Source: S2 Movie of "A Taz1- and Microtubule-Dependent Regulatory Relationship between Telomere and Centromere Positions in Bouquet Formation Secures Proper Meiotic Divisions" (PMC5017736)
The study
The authors work with fission yeast (Schizosaccharomyces pombe) and ask how the positions of telomeres and centromeres relative to the spindle pole body (SPB, the yeast centrosome equivalent) are related to each other in meiosis, using live and still fluorescence imaging of normal and mutant cells.

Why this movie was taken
It is the wild-type reference for live imaging of a kinetochore protein. The cell is haploid but carries both mating-type genes, so it can enter meiosis without mating when nitrogen is removed. Green is GFP-tagged Nuf2, a component of the Ndc80 outer kinetochore complex; magenta is mCherry-tagged Sfi1, an SPB component; overlap looks white. Single panel. Each frame is a maximal projection of nine deconvolved focal planes 0.5 µm apart, one every 10 min, 33 frames (about 5.3 h). In these experiments cells were kept in nitrogen-free medium at 30°C for 4 h, then observed at 25°C. No clock or scale bar is visible in the frames seen.

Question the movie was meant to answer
How does the Nuf2 signal behave over time in a normal meiotic cell, and where is it relative to the SPB?

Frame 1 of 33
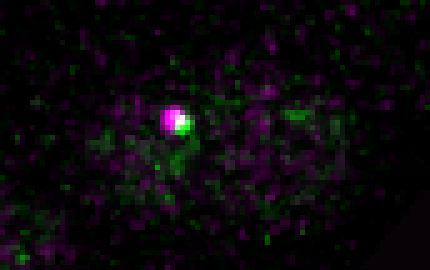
The kinetochores of this haploid cell are still gathered at its spindle pole body, the arrangement fission yeast normally keeps through vegetative interphase. Nuf2 forms one compact spot that partly overlaps the single Sfi1 spot and sits to one side of it, as expected if centromeres lie just inside the nuclear envelope beneath the SPB. The small offset could also include some shift between channels. One Nuf2 spot implies that the three centromeres are clustered, though they could not be resolved at this spacing, and one Sfi1 spot means no spindle has separated the poles. The weak, scattered Nuf2 signal elsewhere is too close to background to call kinetochores.

Nuf2 belongs to the Ndc80 complex, which binds microtubules at the outer kinetochore and helps hold centromeres to the SPB. Earlier work shows that as cells enter meiosis, telomeres take over the SPB, centromeres let go, and Nuf2 leaves the kinetochores during the nuclear "horsetail" movements of prophase, returning before meiosis I. The movie asks when Nuf2 is lost and regained here, and where it is relative to the SPB. Because Nuf2 marks centromeres only while bound, its disappearance alone would not show where they went. After 4 h of starvation, this cell has probably not yet reached that exchange.

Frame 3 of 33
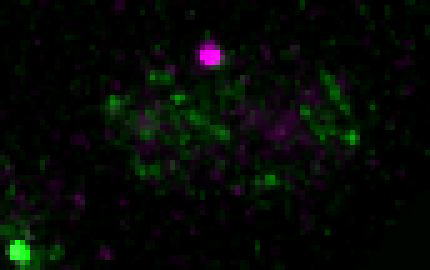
The kinetochores are losing Nuf2, a sign that the cell has entered meiotic prophase. At 10 min Nuf2 still overlaps the edge of the Sfi1 spot, with roughly half the signal it had at the start; by 20 min the SPB has no detectable Nuf2. No equally compact spot appears elsewhere in the cell, so this looks like Nuf2 leaving the kinetochores rather than intact, Nuf2-bearing kinetochores moving off. The faint scattered signal could be background or dispersed protein, though weakly labelled, separated kinetochores cannot be excluded. Bleaching is a poor explanation, since the surrounding signal did not fade.

In earlier work, Nuf2 loss accompanies release of centromeres from the SPB as telomeres gather there (PMC1899494); neither is marked here. The SPB also moved along the cell and partly back, compatible with horsetail movement but undersampled at 10 min. The bright Nuf2 spot outside this cell, which overlaps some Sfi1 signal at 10 min and little at 20 min, probably marks a neighbour's kinetochores near its SPB.

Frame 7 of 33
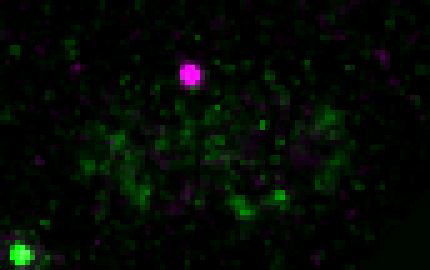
The kinetochores remain without detectable Nuf2 through 60 min, so the loss is a sustained state of this cell, not one missed frame. Sfi1 still marks a single SPB with no compact Nuf2 spot on it or elsewhere. The faint Nuf2-channel patches change place and strength from frame to frame, so they cannot be followed as kinetochores; at 50 min the whole Nuf2 display is about three times dimmer, so patch strength cannot be compared there. A neighbour's bright Nuf2 spot persists at the edge of the field, apart from a brief absence, which again argues against bleaching.

The SPB barely moves at first, then travels roughly a third of the cell's length toward one end between 30 and 40 min and returns over the next 20 min. This strengthens the horsetail interpretation: in fission yeast, dynein pulling on astral microtubules drags the SPB and the telomeres attached to it. Ten-minute sampling hides the individual strokes. The centromeres have probably been released from the SPB, but without Nuf2 their position is unseen.

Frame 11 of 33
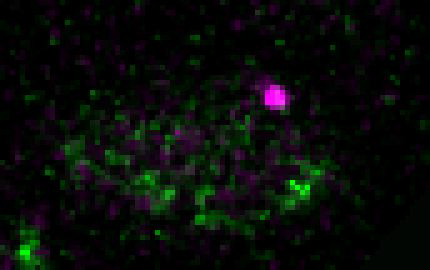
The cell is in sustained horsetail movement, with its SPB now sweeping nearly the full length of the cell while its kinetochores still lack detectable Nuf2. Sfi1 moves from mid-cell toward one end by 70 min, shifts slightly back by 80 min, appears near the opposite end by 90 min, and has started inward again by 100 min. The 80-to-90-min displacement covers over half the cell, so the oscillation has reached both ends. Such reversals fit dynein pulling alternately toward either end, though neither dynein nor microtubules are seen. In fission yeast, these sweeps help align homologous chromosomes; this haploid has no homologues to pair, yet the movement still runs.

No Nuf2 spot travels with the SPB. Most patches lie in a broken arc along the cell's edge from 70 to 100 min. The strongest, at 100 min, reaches about half the contrast of the starting kinetochore spot but is irregular and belongs to that arc. They do not follow the SPB, and look more like autofluorescence or dispersed protein than kinetochores.

The neighbour's Nuf2 spot slipped to the field edge at 70 min and was then diffuse until a smaller, irregular patch brightened there at 100 min, so it no longer serves as a bleaching control.

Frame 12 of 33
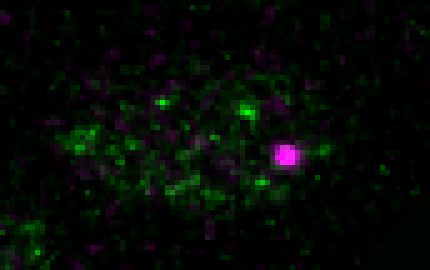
The cell is still in prophase: its kinetochores have not visibly regained Nuf2 by 110 min, about 90 min after the signal was lost. A small Nuf2-channel patch now lies apart from the SPB, but it is no stronger than patches that came and went before, so it would have to persist or join the SPB to count as returning kinetochores.

The single Sfi1 spot stays in the same half of the cell and shifts mainly across its width, with little net travel lengthwise. That need not mean the nucleus has slowed. In other live imaging, the early horsetail oscillation has a period of around 6 min (PMC8392469), shorter than this sampling interval, so the SPB could have swept away and come back along a different side. A real pause is equally possible. One undivided Sfi1 spot shows no sign of a meiosis I spindle, when Nuf2 would be needed again to link centromeres to microtubules.

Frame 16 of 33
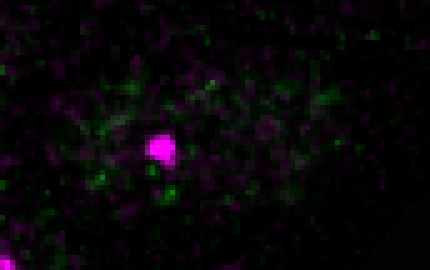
The cell is still in horsetail prophase, with its kinetochores lacking detectable Nuf2 at 150 min, about 130 min after the loss. The patch flagged at 110 min did not persist as a compact spot, so it was not the start of kinetochore reassembly. Another patch, nearer the other cell end, recurs in roughly the same place from 110 to 130 min and is gone by 140 min; it stays put while the SPB moves, and is no brighter than earlier background. Two weak patches now lie beside the SPB, but they are no stronger than that flicker.

The SPB holds nearly the same position at 110 and 120 min, reaches toward one cell end by 130, turns back by 140, then crosses over a third of the cell by 150 min. Nuclear movement therefore has not stopped, consistent with dynein still pulling. The single Sfi1 spot looks slightly larger and less round at 150 min, perhaps because the SPB moved while the focal planes were being collected; separated poles are not visible.

A neighbour's SPB now enters the field edge without visible Nuf2, so that cell may also be in prophase, though its kinetochores could lie outside the view.

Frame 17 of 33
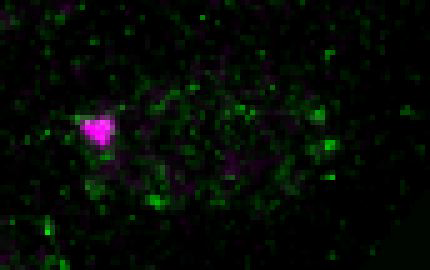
The cell is still in horsetail prophase at 160 min: its SPB has moved about a fifth of the cell's length and now lies near one cell end, while its kinetochores show no convincing return of Nuf2. This fits continued dynein-driven pulling, though a net shift over 10 min could hide a full reversal.

Nuf2-channel speckles are stronger than at 150 min, but they rise outside the cell as well, so background or noise is a better explanation than Nuf2 reloading. A thin, weak fringe touches the Sfi1 spot without forming the compact focus seen at the start. One patch near the cell's side lies close to where a patch sat at 150 min and did not follow the SPB, so it is probably not an SPB-attached kinetochore cluster; a detached centromere cannot be excluded.

Sfi1 remains one slightly angular spot, with no resolved poles. The neighbour's SPB has left the view.

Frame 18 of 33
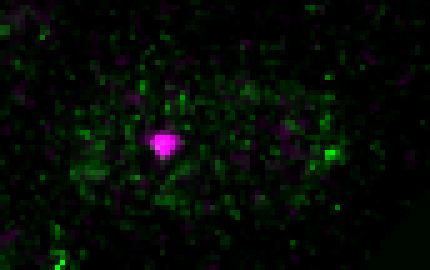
The cell is still in prophase at 170 min, about 150 min after Nuf2 was lost. Its SPB has left the cell end and moved inward by roughly a quarter of the cell's length. That reversal fits continuing horsetail movement, with the net pull on astral microtubules now probably toward the other end, although one 10-min step cannot show how many strokes occurred.

The kinetochores have not visibly regained Nuf2. The weak fringe beside the SPB at 160 min is gone, which supports reading it as background rather than early reloading. The patch near the cell's side is dimmer but in nearly the same place, and another stays near the far cell end. Neither followed the SPB, so they are more likely stationary autofluorescence than SPB-attached kinetochores, though detached centromeres cannot be ruled out.

Sfi1 is again a compact, rounder spot, so its angular shape earlier probably reflected motion or noise, not separating poles. No meiosis I spindle is evident.

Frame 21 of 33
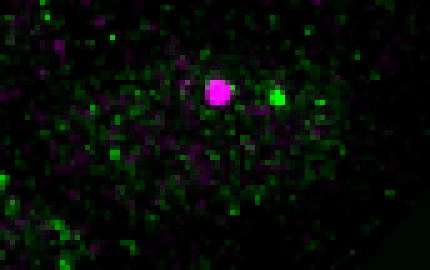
The kinetochores may be starting to regain Nuf2, about 180 min after losing it. At 200 min a compact Nuf2 spot, brighter than the recent background patches, lies about a fifth of the cell's length from the SPB. At that distance it could still be inside the nucleus, as expected if Nuf2 reloads on centromeres before they return to the SPB. A weaker patch lay not far away at 190 min, but the two cannot be linked across 10 min. One spot could be clustered centromeres or only the brightest, and until it persists or approaches the SPB a chance bright patch remains possible. The diffuse patch beside the SPB at 180 min did not last.

The SPB shifted little between 170 and 190 min, then moved toward mid-cell and one side by 200 min. Horsetail movement may be waning, although complete strokes could be hidden between frames. Sfi1 remains one spot, so meiosis I has not visibly begun.

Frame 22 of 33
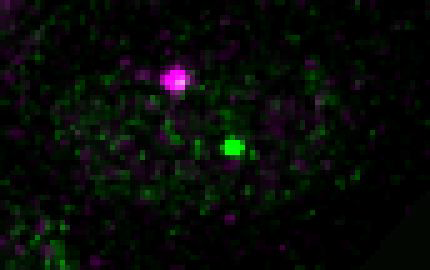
The kinetochores are very probably reassembling with Nuf2 while still away from the SPB. At 210 min the cell again has one compact Nuf2 spot, now larger and clearly brighter than at 200 min while the background has not risen with it. That makes a chance bright patch, which I left open last time, unlikely. The spot and the SPB shifted by a similar amount along the cell, as two parts of one nucleus could, but their separation grew to nearly a third of the cell's length. Centromeres therefore appear to regain Nuf2 before they regain SPB contact, with no net approach yet.

One spot suggests that the three centromeres are clustered, or that only some carry enough Nuf2 to see. A small pale overlap on the SPB's edge might be a kinetochore already there, but is weak enough to be noise. Rebuilding the outer kinetochore would prepare centromeres to capture microtubules for meiosis I; the single Sfi1 spot shows no separated poles yet.

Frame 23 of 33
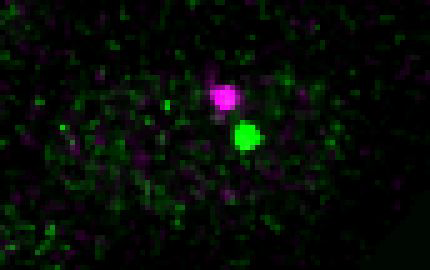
The kinetochores are now carrying more Nuf2 and lie closer to the SPB. At 220 min the single Nuf2 spot is larger than at 210 min, and its distance from the SPB has halved to about a seventh of the cell's length, with the two signals still not overlapping. This confirms that Nuf2 returned while the centromeres were away from the SPB. The growth could reflect further loading, centromeres gathering into one cluster, or both.

The SPB made most of the approach, moving toward mid-cell while the Nuf2 spot shifted much less. An elongated horsetail nucleus relaxing into a rounder one could do this. In other work, SPB microtubules also capture kinetochores and draw them back before meiosis I, but microtubules are unseen here, and projection hides any separation in depth. The pale overlap on the SPB at 210 min is gone, so it was probably noise. Sfi1 remains one spot, with no visible spindle.

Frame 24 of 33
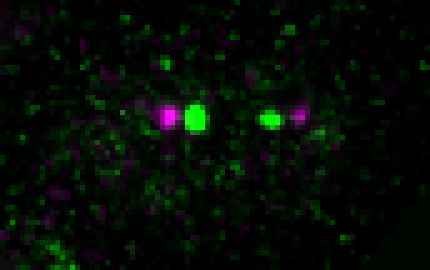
The cell has built a meiosis I spindle and its kinetochores have divided into two groups, one facing each pole. The single Sfi1 spot of 220 min is now two, about two-fifths of the cell's length apart, and two Nuf2 spots lie on the line between them, each just inside one pole. The kinetochores have therefore probably attached to spindle microtubules, which are unseen; the switch happened within one 10-min gap, so capture and spindle elongation cannot be ordered.

Positions near the poles could mean anaphase I. However, this haploid's chromosomes have no homologues, so unpaired chromosomes could also be pulled to either pole without a metaphase alignment.

The Nuf2 groups are unequal. A 2:1 split of three chromosomes whose sister kinetochores travel together would do this, but the weaker group also faces the weaker Sfi1 spot, so depth may contribute. The Nuf2 regained since about 200 min thus preceded visible pole separation.

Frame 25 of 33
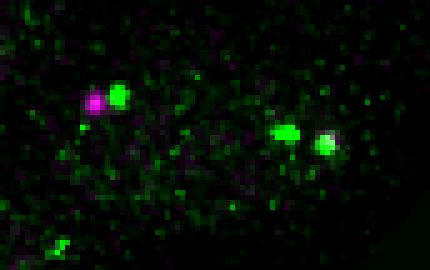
The cell is in anaphase I, with its spindle elongating and carrying the kinetochore groups apart. By 240 min the two Sfi1 poles are about 1.8 times farther apart than at 230 min, spanning roughly three-quarters of the cell's length, and the facing Nuf2 spots are more than twice as far apart. The Nuf2 spot at the brighter pole keeps about the same distance from it, so its movement comes mainly from pole separation (anaphase B), probably by microtubules sliding in the unseen midzone.

The other pole now has two Nuf2 foci: one overlapping Sfi1, presumably a kinetochore that has reached the SPB, and an elongated one trailing on the spindle. The three foci are similarly strong, as one chromosome each would give. At 230 min the brighter pole's group held nearly two-thirds of the Nuf2 signal; it now holds about a third. The trailing focus may therefore be a chromosome that left that group, not one that fell behind the other pole, although saturated signal and depth make this tentative.

In other fission yeast meioses without chiasmata, including haploid ones, sister kinetochores frequently attach to opposite poles while cohesion still holds them together (PMC8061696). Such a tug-of-war could leave a stretched, lagging focus like this one.

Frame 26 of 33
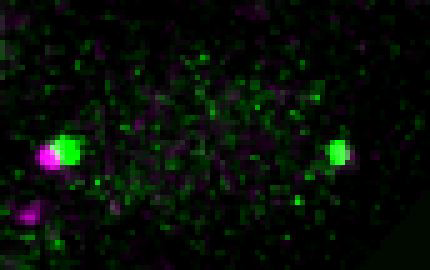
The cell is completing the segregation of anaphase I: its poles have reached opposite cell ends, each with one Nuf2 group. By 250 min the Sfi1 poles are about a quarter farther apart than at 240 min, spanning roughly 90% of the cell's length. Separation has slowed compared with the previous interval, probably because the spindle has nearly run out of room or is finishing its elongation.

The kinetochores have also drawn closer to their poles. At the brighter pole Nuf2 now overlaps the inner edge of Sfi1, as expected if kinetochore microtubules shorten (anaphase A) alongside spindle elongation. At the other, where Sfi1 is faint, the trailing focus is gone and one Nuf2 spot remains. The brighter pole's share of the Nuf2 signal has risen from about a third to three-fifths, while the other side's has fallen to two-fifths. The laggard therefore more likely joined the brighter pole's group than the group it lay nearer, giving a probable 2:1 split. That would require it to cross much of the spindle within 10 min; the crossing was not seen, and saturation or depth could distort the shares.

A third Sfi1 spot near the field edge probably belongs to a neighbour.

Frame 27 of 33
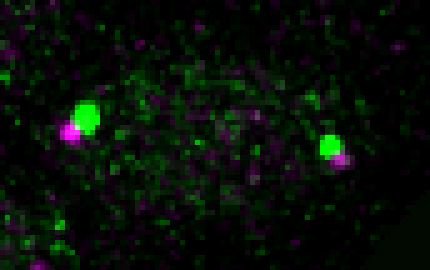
The cell has probably finished anaphase I and may now be taking its spindle apart, since its poles have stopped separating. By 260 min the Sfi1 poles are about a tenth closer together than at 250 min, and the Nuf2 groups have come inward with them. Once the midzone no longer pushes, the two nuclei could relax back from the cell ends, although a spindle tilting in depth would also look shorter.

The kinetochores remain one compact Nuf2 group beside each pole. They therefore keep Nuf2 and stay near the SPBs as meiosis I ends, unlike in prophase. Both groups now sit off the pole-to-pole line, which would fit slackening spindle tension, but the shift is alike at both poles and could be drift between channels.

No laggard reappears. The group at the originally brighter pole is still larger, favouring two chromosomes there, though the count remains uncertain. The other pole's Sfi1 is clear again, so its earlier faintness was probably focus. The extra Sfi1 spot moved independently, supporting a neighbour.

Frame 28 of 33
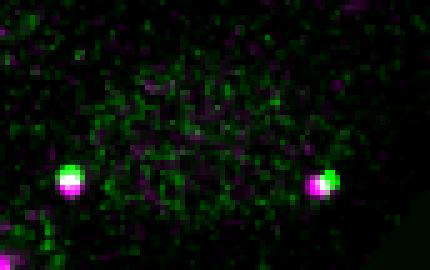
The two daughter nuclei have probably been freed from the meiosis I spindle and are turning independently. By 270 min the Sfi1 poles are almost another tenth closer together, and both have shifted toward the same side of the cell, one about twice as far as the other. A second shortening supports spindle disassembly over a brief tilt, although the microtubules are unseen.

The kinetochores stay clustered at their SPBs and now overlap Sfi1 more. At one pole Nuf2 lies beside the SPB; at the other it has moved from the inward side to the side facing the cell end. A spindle pulling on kinetochores should keep them between the poles, so this SPB has probably swung around its nucleus. The offsets now differ between poles, so channel drift alone cannot explain them.

Each nucleus still has one Sfi1 spot, so no meiosis II spindle is visible. The Nuf2 groups look less unequal, weakening brightness as a guide to chromosome number.

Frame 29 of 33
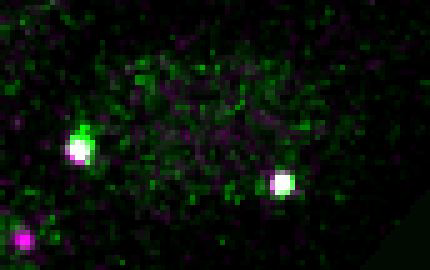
The two daughter nuclei are probably in the interval between meiosis I and II, with their kinetochores now held closely at the SPBs. By 280 min Nuf2 overlaps Sfi1 almost completely at one pole and mostly at the other, so the centromeres have kept Nuf2 and regained an SPB-associated arrangement like that at the start. Projection could add some overlap if a kinetochore lies above or below its SPB.

The SPBs are about a sixth closer together, the largest shortening so far. One moved inward along the cell while the other moved mainly across it, as independent nuclei would do once no rigid spindle joins them. This further supports meiosis I spindle disassembly.

At the latter SPB, a short Nuf2 extension points away from it. It may be a less tightly clustered kinetochore, or a background patch that will not persist. Each nucleus still has one Sfi1 spot; duplicated SPBs could lie unresolved within it, but no meiosis II spindle is visible.

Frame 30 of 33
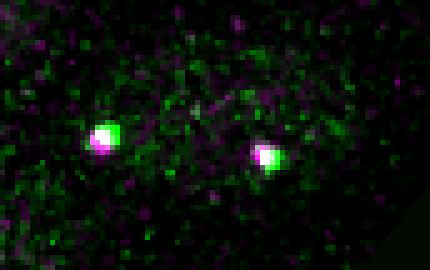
The two daughter nuclei are moving back toward mid-cell between meiosis I and II, their kinetochores still clustered at the SPBs. By 290 min the Sfi1 poles are about a fifth closer together, again the largest shortening so far, and both SPBs have moved inward. Their separation is now little more than half its maximum at 250 min, so an intact spindle merely tilting in depth is an unlikely explanation. The nuclei are probably recentring after spindle disassembly, perhaps helped by cytoplasmic microtubules, which are unseen.

Each kinetochore group keeps strong, compact Nuf2 but overlaps its SPB less fully than at 280 min. Nuf2 lies partly on the inward side of one SPB and toward the cell end at the other. Turning of the nuclei could produce this, though a channel shift may contribute because both offsets share a lengthwise direction. The short Nuf2 extension has gone, either gathered into the cluster or never kinetochore signal. Sfi1 remains one spot per nucleus, with no visible meiosis II spindle.

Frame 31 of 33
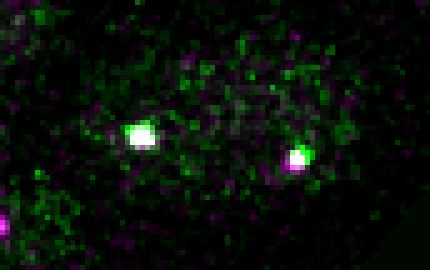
The two daughter nuclei have probably stopped drawing together and remain between meiosis I and II, with their kinetochores still held at the SPBs. At 300 min the Sfi1 poles are only about 3–4% closer than at 290 min, after a fifth in the previous interval. Both SPBs instead shifted the same way along the cell, by about a tenth of its length, one toward mid-cell and the other back toward its cell end. The cell's outline barely moved, so drift explains little of this: both nuclei were displaced together, and the pair is now centred along the cell. That gives the recentring interpretation some support, though neither the force nor any link between the nuclei is seen.

Nuf2 stays compact and now overlaps Sfi1 almost completely at one pole, where its thin fringe has left the inward side. At the other it still extends slightly toward the cell end. These small changes fit turning nuclei or clusters settling against the SPBs, though projection and channel shift limit the reading. One Sfi1 spot per nucleus still means no visible meiosis II spindle. The Sfi1 spot at the field edge probably belongs to a neighbour.

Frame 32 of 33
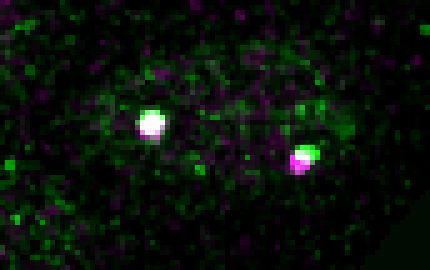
The two daughter nuclei are still between meiosis I and II at 310 min, with no visible meiosis II spindle and with Nuf2-bearing kinetochores clustered at their SPBs. The Sfi1 poles are again only about 2–3% closer, so the drawing together that followed spindle disassembly has essentially ended. The joint shift seen at 300 min has not continued: one SPB moved slightly inward and across the cell while the other barely moved in the field. Part of the movement across the cell is drift, but drift is shared, so the difference between the SPBs still fits two nuclei moving independently by small amounts.

At the nearly stationary SPB, Nuf2 now lies further to one side, with less overlap. The kinetochore cluster probably shifted around the SPB as the nucleus turned, or loosened slightly, but it has not detached as in prophase. At the other SPB overlap is almost complete, with a thin Nuf2 fringe on the same side of Sfi1, so a channel shift probably accounts for part of both offsets. Sfi1 remains a single spot per nucleus, although closely paired SPBs would not be resolved.

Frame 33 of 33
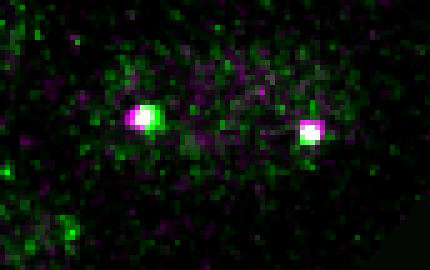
The two daughter nuclei still show no meiosis II spindle at 320 min, and their kinetochores remain clustered at the SPBs. The Sfi1 poles are about a tenth farther apart, the first separation since 250 min, but the Nuf2 clusters barely separated. The SPBs therefore moved around their clusters more than the nuclei moved apart, as turning nuclei would allow. Nuf2 now lies on the inward side of one SPB and overlaps the other more fully. Both offsets changed direction, so the constant channel shift I suggested at 310 min explains little of them, though drift between exposures could contribute.

Sfi1 is still one spot per nucleus, so the movie ends before visible meiosis II. Across it, Nuf2 starts at the SPB, is undetectable from about 20 min, returns away from the SPB at about 200–210 min, divides with the poles at meiosis I, and then stays at the SPBs. Where the centromeres lay during the gap remains unseen.

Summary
Kinetochores link centromeres to microtubules, and in fission yeast interphase they are held at the SPB. This cell starts that way, with Nuf2 partly overlapping the single SPB (0 min). Nuf2 weakens at 10 min and is undetectable by 20 min, as meiotic prophase probably begins. The SPB then travels widely along the cell, reaching both ends by 90 min and still moving at 170 min, as expected when dynein pulls on astral microtubules (neither is labelled). Ten-minute sampling hides individual strokes.

A compact Nuf2 spot appears away from the SPB at 200 min, is convincing at 210 min, and is larger and nearer at 220 min. By 230 min two separated poles face two Nuf2 groups, implying a meiosis I spindle. The poles reach maximum separation at 250 min, with Nuf2 closer to them. They then draw together until 310 min, probably after spindle disassembly, while Nuf2 stays at each SPB. No meiosis II spindle is visible by 320 min.

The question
In this cell, Nuf2 begins at the SPB, disappears for about 180 min of prophase, returns at a distance from the SPB, then divides with the poles and stays associated with them. The movie answers this clearly for the Nuf2 signal: frames 1–3 show loss, frames 3–20 no convincing kinetochore signal, frames 21–23 return away from the SPB, frames 24–26 segregation, and frames 27–33 continued proximity to the SPBs.

It answers only partly for centromeres, because Nuf2 cannot report their position while absent. Weak kinetochore signal could also be lost in background. Capture fell between frames 23 and 24, and only one cell is followed.

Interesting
First, returning Nuf2 forms one compact spot away from the SPB (frames 22–23). Centromeres may stay or become clustered without SPB contact, or only some may have loaded enough Nuf2 to see. In the paper's movie of a bqt1Δ haploid, Nuf2 instead strengthens at or beside the SPB before meiosis I, so the distance here may depend on the normal telomere arrangement; that compares one cell with one. Off-SPB return is likely; clustering is uncertain. Imaging a constitutive centromere marker, such as Cnp1, with Nuf2 every minute would test it.

Second, anaphase I showed a trailing Nuf2 focus (frame 25), gone by frame 26. The brighter pole's share of Nuf2 fell from nearly two-thirds to a third and rose again to three-fifths, so one chromosome probably left that group and rejoined it, ending in a 2:1 split. Without homologues, sister kinetochores frequently attach to opposite poles (PMC8061696), which could delay it. Foci also trail in the bqt1Δ haploid. Confidence is moderate, because the signal saturates. Individually tagged centromeres in haploid and diploid meiosis would test this.

Third, after meiosis I the SPBs returned to little more than half their maximum separation, and the pair became centred along the cell, with Nuf2 retained (frames 27–32). Nuclei may recentre actively or relax passively. The approach is clear; its cause is unknown. Nuclear-envelope and tubulin markers, with microtubule depolymerisation after anaphase, could distinguish these.

